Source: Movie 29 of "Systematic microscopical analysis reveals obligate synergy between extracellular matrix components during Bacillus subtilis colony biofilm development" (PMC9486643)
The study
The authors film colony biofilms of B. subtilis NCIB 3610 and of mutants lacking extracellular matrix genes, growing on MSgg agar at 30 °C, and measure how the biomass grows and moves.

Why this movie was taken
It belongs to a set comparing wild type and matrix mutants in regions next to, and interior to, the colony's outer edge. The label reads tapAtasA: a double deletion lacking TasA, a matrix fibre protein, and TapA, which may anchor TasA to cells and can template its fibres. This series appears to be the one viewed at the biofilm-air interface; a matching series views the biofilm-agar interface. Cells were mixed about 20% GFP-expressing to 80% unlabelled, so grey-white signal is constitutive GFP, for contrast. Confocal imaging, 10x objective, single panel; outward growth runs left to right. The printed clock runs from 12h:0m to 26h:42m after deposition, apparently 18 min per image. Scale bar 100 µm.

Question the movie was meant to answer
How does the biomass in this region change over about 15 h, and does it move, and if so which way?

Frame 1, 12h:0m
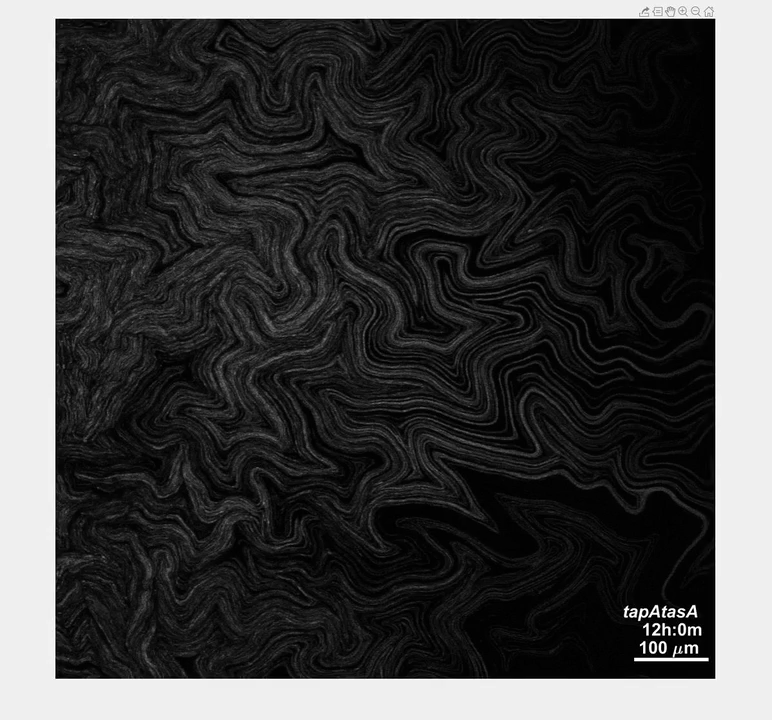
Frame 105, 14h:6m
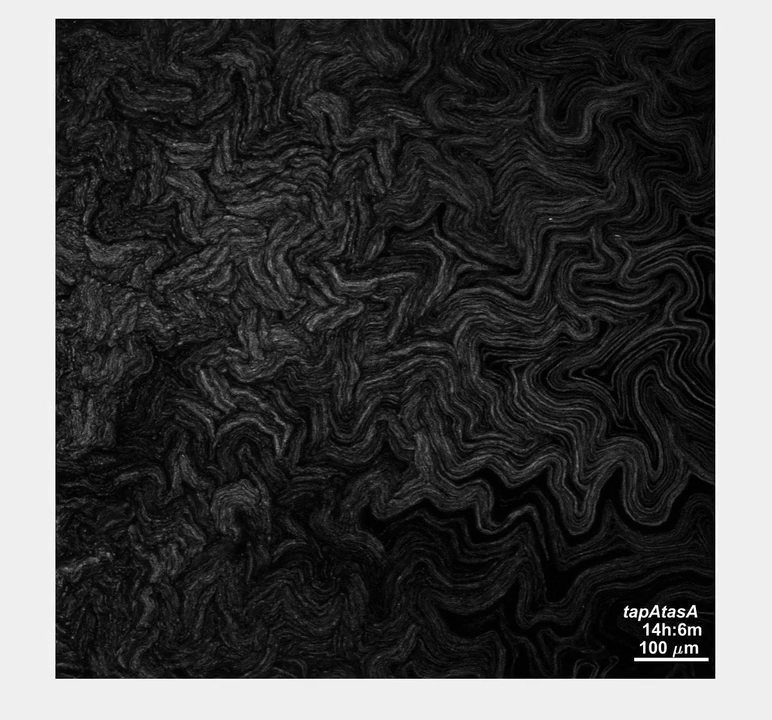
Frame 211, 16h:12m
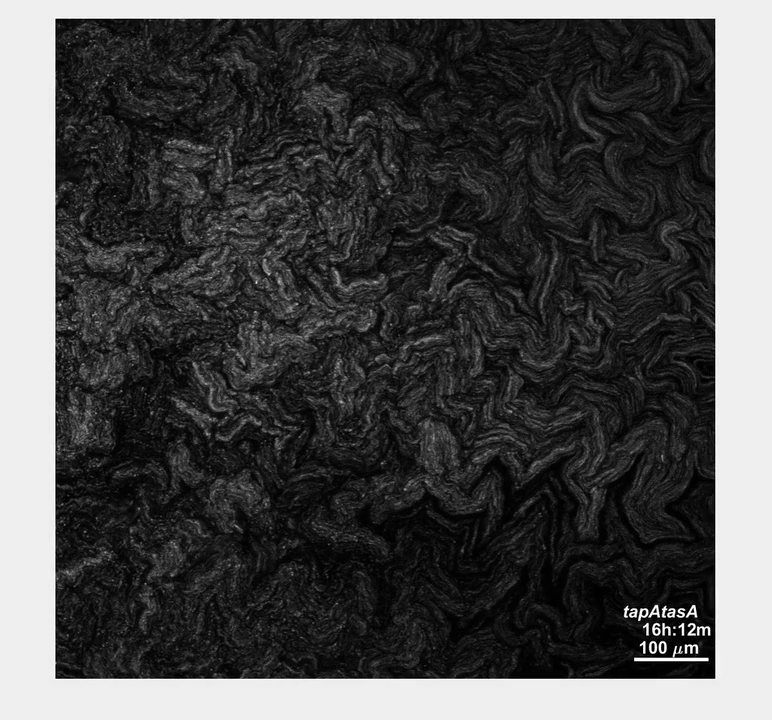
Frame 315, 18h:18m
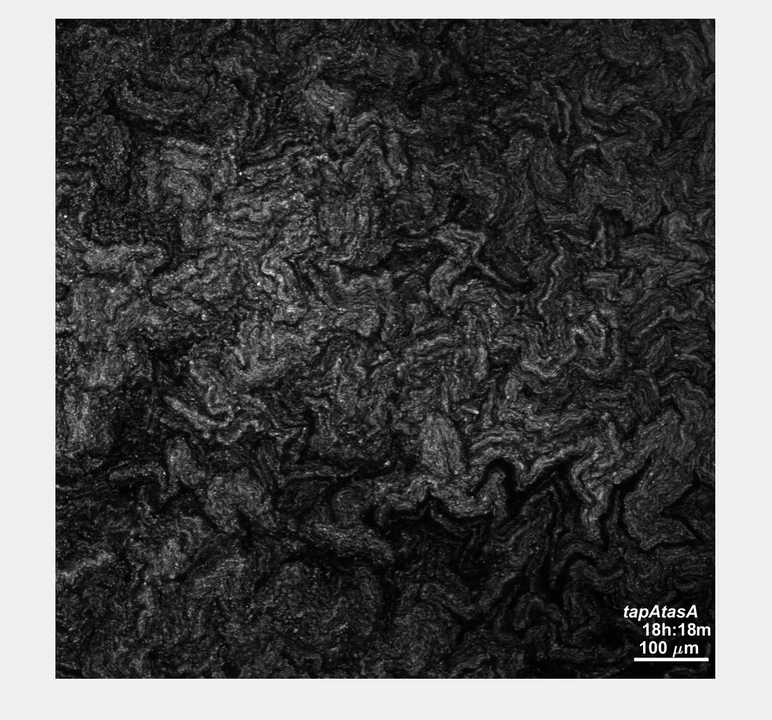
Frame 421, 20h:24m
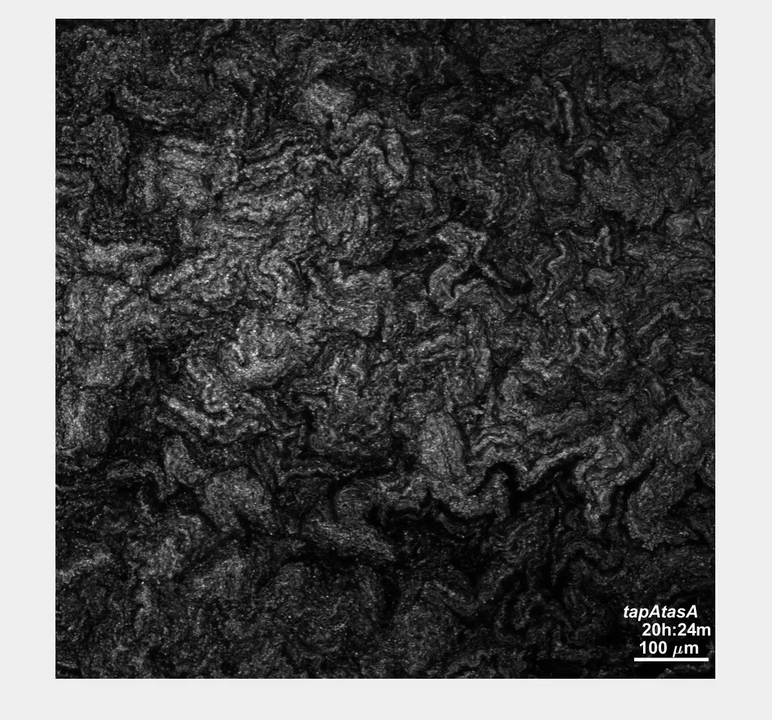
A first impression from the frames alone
Travel switches off within about two hours, and crumpling takes over from the inside outward. In the frames, outward strands move toward the edge early. The notes measure about 80 µm by 14h6m, slowing from about 65 to 10 µm/h. The same strands then pack, kink and turn speckled, as the interior did earlier. The drop in speed is much sharper than a gradual fall in growth would suggest. Inference: the field is crossed by an outward-moving boundary between a mobile rim and a jammed layer. If so, only a narrow band behind the colony edge drives expansion, and biomass arrests once that band has moved on. Nutrient-limited growth could give a similar order of events, but would not obviously tie the stop to local packing. The colony edge itself is not identified here.

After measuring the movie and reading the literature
Outward travel fades from the inside outward
In one movie of a matrix-mutant bacterial colony, outer biomass slides outward for about two hours and slows progressively from the inside outward; chains lose half their speed before they lose half their smooth alignment, but the cause of the stop is untested.

The first reader saw outward-moving strands in a tapAtasA colony stop within about two hours and crumple from the inside outward. In this one field the movement and timing are real. The cause was not tested: the edge is outside the field and thickness is not measured.

Velocimetry that recovers a synthetic stretch gives 78 µm/h outward in the outermost fifth at 12.0 h and 6 by 14.4 h, while the innermost fifth is already still. Outer material moves 55-78 µm by about 14.1 h. The stop is a smooth decay, and it runs outward, with decay times from about 0.3 to 1.05 h. Radial stretching fades in the same order across the middle zones, though the outermost zone is noisy.

Against a unique moving front, a shared decay fits at least as well as a travelling wave, and the fading moves faster than the paper's tapAtasA edge. For it, decay times differ threefold across the field, and footprints still grow after 24 h. Slowing is clear in 2 of 5 other movies, one with the edge in view, weak in 2 and absent in 1.

The reader tied the stop to packing. Within a column, speed does not follow gaps or line order, in a test that recovers an implanted half-SD effect. Packing on a larger scale is not excluded, since bands slow at similar gap fractions. Half the speed is lost before half the line order in 27 of 27 tapAtasA tiles and 11 of 11 tasA tiles. A near-complete stop comes first in only 12 of 27 and 9 of 11. So slowing begins before disorder, but a full stop before disorder is not established.

The source paper already concludes that expansion is peripheral monolayer growth, and describes density-restricted movement followed by twisting in wild type. It reports no coordinated translation in the mutants, which does not mention the first two hours here. Its viewed figures do not map speed by position and time. Among papers opened, an E. coli colony model is nearest, with in-plane velocity only in a peripheral annulus.

This is a new case of a known kind, modest in interest. Wild type and a tapAtasA edge movie remain to be tested, since file slots did not match their text.

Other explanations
1. Growth falls everywhere at once. A separable pattern left 3.8 µm/h (32 free parameters) against 5.2 for a binned travelling wave, total SD 15.9: this goes against preferring a wave, and an exponential wave is itself separable. Against a purely shared decay: decay time rises about threefold outward, with non-overlapping ranges. Colony footprints still grow from 24 to 48 h (Fig. 1B), so the stop is not colony-wide, although growth may still slow. About 0.2 alone.
2. Nutrient-limited growth following the edge. Same order; cannot be separated here from growth turning upward. About 0.4 as a contributor.
3. Kinematic necessity. Speed at a point sums expansion inside it, so with a still interior some inside-out order of speed is expected (inference). The stretching order is better evidence, but its outermost zone is noisy.
4. Drift, focus or display. Unlikely as the main cause: the interior is still in the same images. Texture loss may partly be overlying layers in the projection.

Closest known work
Nearest opened besides the source: PMC6411370, E. coli on hard agar; in its model in-plane velocity exists only in a narrow peripheral annulus and turns vertical inside. Same kinematics; species and chaining differ.
PMC9486643 (opened, source): same experiment and peripheral-growth conclusion; no velocity map of the mutants.
PMC12919038 (opened): B. subtilis biofilms expand from a narrow vegetative front, sporulation follows the edge's path. Same front; I saw no strand velocity or texture in the passages read.
PMC6533293 (opened): chaining B. subtilis buckles, kinks and forms multilayers; I saw no moving stop in the passages read.
PMC12106844 and PMC5296600 (abstracts only): related edge-growth ideas.
Left as new: a measured inside-out decay in one tapAtasA field, the early travel not mentioned in the source passages read, and half-speed before half-coherence in 2 of 2 movies tested.

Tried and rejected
'Stop first, then crumple' as a strict order: rejected in the strong form by the 90% test (12 of 27 tiles, median lag -0.15 h, tapAtasA; 9 of 11, 0.75 h, tasA). The 90% mark is sensitive to late creep and noise. Tile stop time does not follow initial coherence at matched x (rho 0.08, p 0.68; tasA -0.27, p 0.42).
Travelling wave over separable decay: not decisive.
Local packing: no relation with speed (speed repeats between steps at 0.70-0.85 and gaps at 0.89-0.98, implanted effect recovered) or with stretching (without its own control). Over time raw stretching-gap rho was 0.02-0.33, mostly weakly positive, before position was removed.
Brightness as biomass: not used, although it keeps rising.
Division time: Fig. 4B gives about 54 min for tapAtasA at the periphery, with no time course in this region.

